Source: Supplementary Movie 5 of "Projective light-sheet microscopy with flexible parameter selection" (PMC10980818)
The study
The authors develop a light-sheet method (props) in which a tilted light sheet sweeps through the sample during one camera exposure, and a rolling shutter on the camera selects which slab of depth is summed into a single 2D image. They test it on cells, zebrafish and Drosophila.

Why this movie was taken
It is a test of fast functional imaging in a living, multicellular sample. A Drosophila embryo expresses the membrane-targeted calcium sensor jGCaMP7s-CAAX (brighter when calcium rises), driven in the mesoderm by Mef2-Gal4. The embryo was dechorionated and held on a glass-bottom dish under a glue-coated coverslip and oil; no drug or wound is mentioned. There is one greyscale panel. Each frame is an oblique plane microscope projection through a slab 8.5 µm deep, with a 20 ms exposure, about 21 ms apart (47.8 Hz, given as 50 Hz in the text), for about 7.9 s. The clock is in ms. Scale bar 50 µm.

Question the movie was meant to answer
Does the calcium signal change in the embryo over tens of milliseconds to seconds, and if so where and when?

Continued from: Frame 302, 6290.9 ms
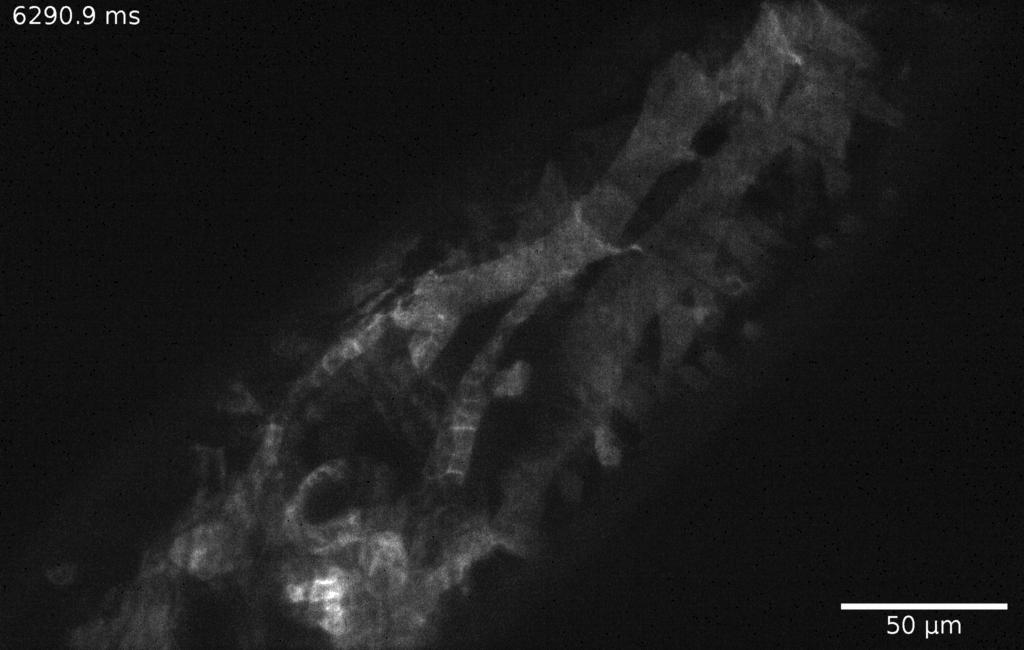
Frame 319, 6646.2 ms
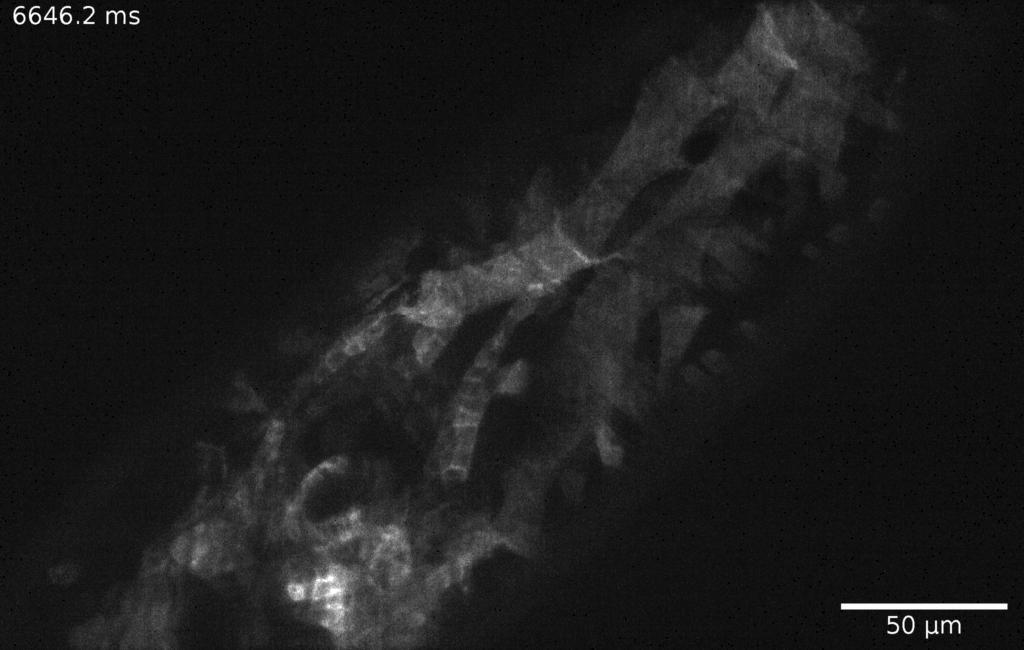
The sheet segment beside the beaded strip is contracting, with calcium still high. Its jGCaMP7s-CAAX signal rises by about another quarter while its far end, with the pointed inner corner, moves 6-7 µm back toward the strip. The end beside the strip moves only 2-3 µm the other way, so both ends close in and the segment shortens by about an eighth. The dim sheet beyond follows, and the dark gap within it lengthens toward the retreating corner, as expected if passive tissue is being pulled.

The active segment ends at a crisp border, sharpest after about 6520 ms. This may be a cell or fibre boundary where the calcium rise stops, so only the near part of the sheet is involved. Compressed or folded membrane probably sharpens that line and adds to the brightening, including the small spot that appears where the interior column meets the segment. The beaded strip keeps fading, so recovery there, together with some movement out of the slab, overlaps with shortening farther along.

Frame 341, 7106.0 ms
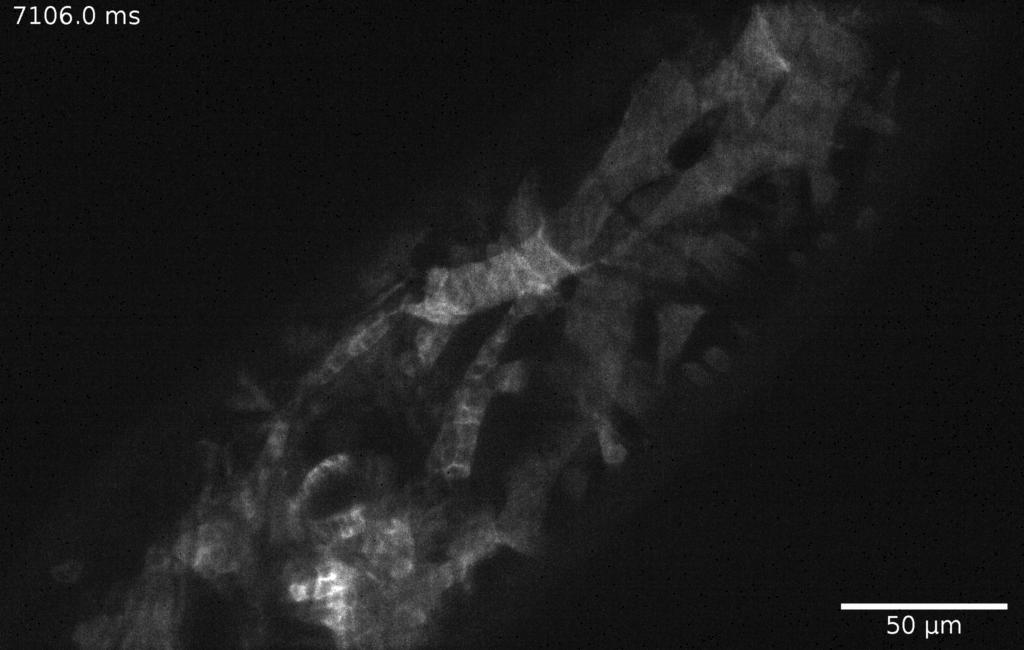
The sheet segment beside the beaded strip keeps contracting, and its calcium is still high. Its far border retreats about another 5-6 µm toward the strip while the near end stays almost fixed, so it again loses roughly a tenth of its length. The jGCaMP7s-CAAX signal rises gradually as it shortens. Fine crosswise ridges, clearest by 7106 ms, suggest that membrane is buckling as the tissue compacts, so folding probably accounts for some of that brightening.

The dim sheet beyond is pulled along without a flash. It moves less with distance, about 4 µm at its oval hole and about 2 µm near the embryo's end, so it is being stretched as well as dragged, as expected for passive tissue in series with a contracting one. Its long dark gap narrows, reversing the earlier lengthening, perhaps because stretching draws the edges together or tissue shifts in depth.

The interior column's upper end follows the segment while its lower end stays put, suggesting attachment or close contact. The beaded strip stays dim, with no third wave.

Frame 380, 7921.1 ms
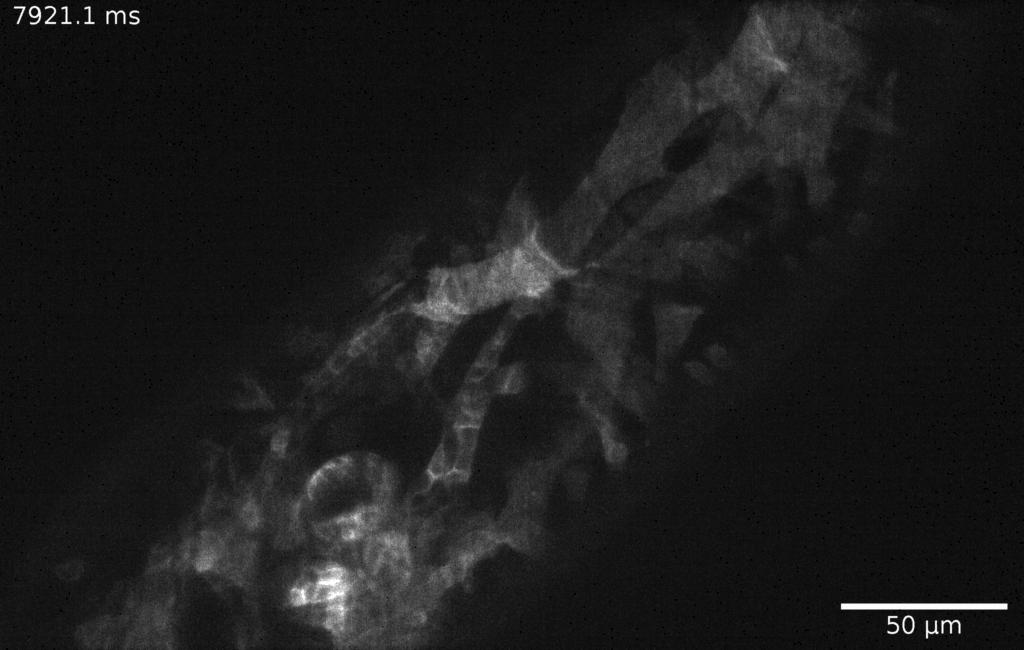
The contraction of the sheet segment is levelling off, while its calcium probably stays raised. The far border retreats only about 3 µm, nearly all of it before about 7520 ms, and the jGCaMP7s-CAAX signal holds near a plateau. The crosswise ridges soften without the segment dimming, so folded membrane alone is unlikely to explain its brightness. The strip that fired first keeps fading, and no third cycle begins before the recording ends.

In the dim sheet beyond, the long gap reopens with the segment still short, which weakens my idea that stretch had drawn its edges together; shifts in depth are more likely.

Nearer the bright end, the curved wall around a dark interior, already a faint arc at the start, becomes a nearly complete dome about 25 µm across, probably a gut chamber or other hollow organ. Its wall brightens by a further quarter in place, so it may be moving into the slab or slowly gaining calcium; this movie cannot tell which. Beside it, the interior column's lower end spreads and its membranes sharpen without a flash, so contraction elsewhere is probably displacing the column passively.

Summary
The mesoderm of this embryo shows local calcium rises, some coupled to contraction, while its remaining tissue is mostly moved passively. A flank piece brightened at about 330-670 ms before nearby tissue shifted. A cell group beside the end cluster fired twice, peaking near 1250 and 3350 ms, and a short flank fibre was high by 1713-2048 ms. On the opposite flank, activity stepped through three units: the tip cells with the first 50 µm of the beaded strip (steepest near 2215 ms), the strip's middle (2500 ms) and, weakly, the sheet segment beyond (2740 ms). The first two repeated near 4600 and 4870 ms. The sheet segment followed strongly only at about 5940 ms and, by 7921 ms, had shortened by nearly a third, dragging dim tissue along.

Calcium triggering contraction, followed by slower clearance by pumps, fits these events, but membrane folding and movement through the slab contribute to some. The interior column and its round neighbour were mostly displaced without flashing. Muscle identity, embryo stage and the trigger remain uncertain.

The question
Yes: calcium signal very probably changes locally, with most rises taking about 0.1-0.5 s and declines lasting around a second or more. The movie answers this partly: timing and place are clear, but calcium is not fully separated from movement. The best evidence is the group beside the end cluster, which brightens twice in place, and the strip's two cycles, in which about 50 µm of tissue rises almost at once and the next unit follows 0.27-0.28 s later. The late segment links brightness to shortening: its signal steps up at about 5940 ms and its border retreats from about 6060 ms. Its signal then roughly doubles, more than the shortening alone would concentrate it. In the paper's full-depth recording of an embryo with the same sensor, strong local rises also last for seconds, when sliding through a thin slab is less of a concern. With no calcium-independent marker, the hooked flank cell, the end cluster and the dome cannot be interpreted confidently.

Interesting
1. Three serial units fired in order with lags of about 0.28 and 0.24 s; about 2.4 s later the first two repeated, but the third waited about 1.1 s. Late embryos are known to make partial segmental waves driven by motor neurons, after earlier muscle-driven twitches (PMC3631234). I am confident of the order and lags, but unsure whether these units are segments and whether nerves or gap junctions link them. Silencing motor neurons, innexin knockdown and longer recordings would test it.

2. The late segment's bright signal stops at a crisp border with a pointed corner, already sharp by 2863 ms, so this is probably a pre-existing cell or attachment boundary limiting activity. I am fairly sure of the border but less sure it blocks calcium. A junction or attachment marker with a calcium-independent membrane marker, plus laser cutting, would test both.

3. The dome-shaped wall, a faint arc at 0 ms, begins to brighten after about 5300 ms and roughly triples by 7921 ms in nearly the same place. A slow calcium rise in gut muscle is therefore possible, as is a depth shift. Confidence is low. Volumetric, two-marker imaging would decide.

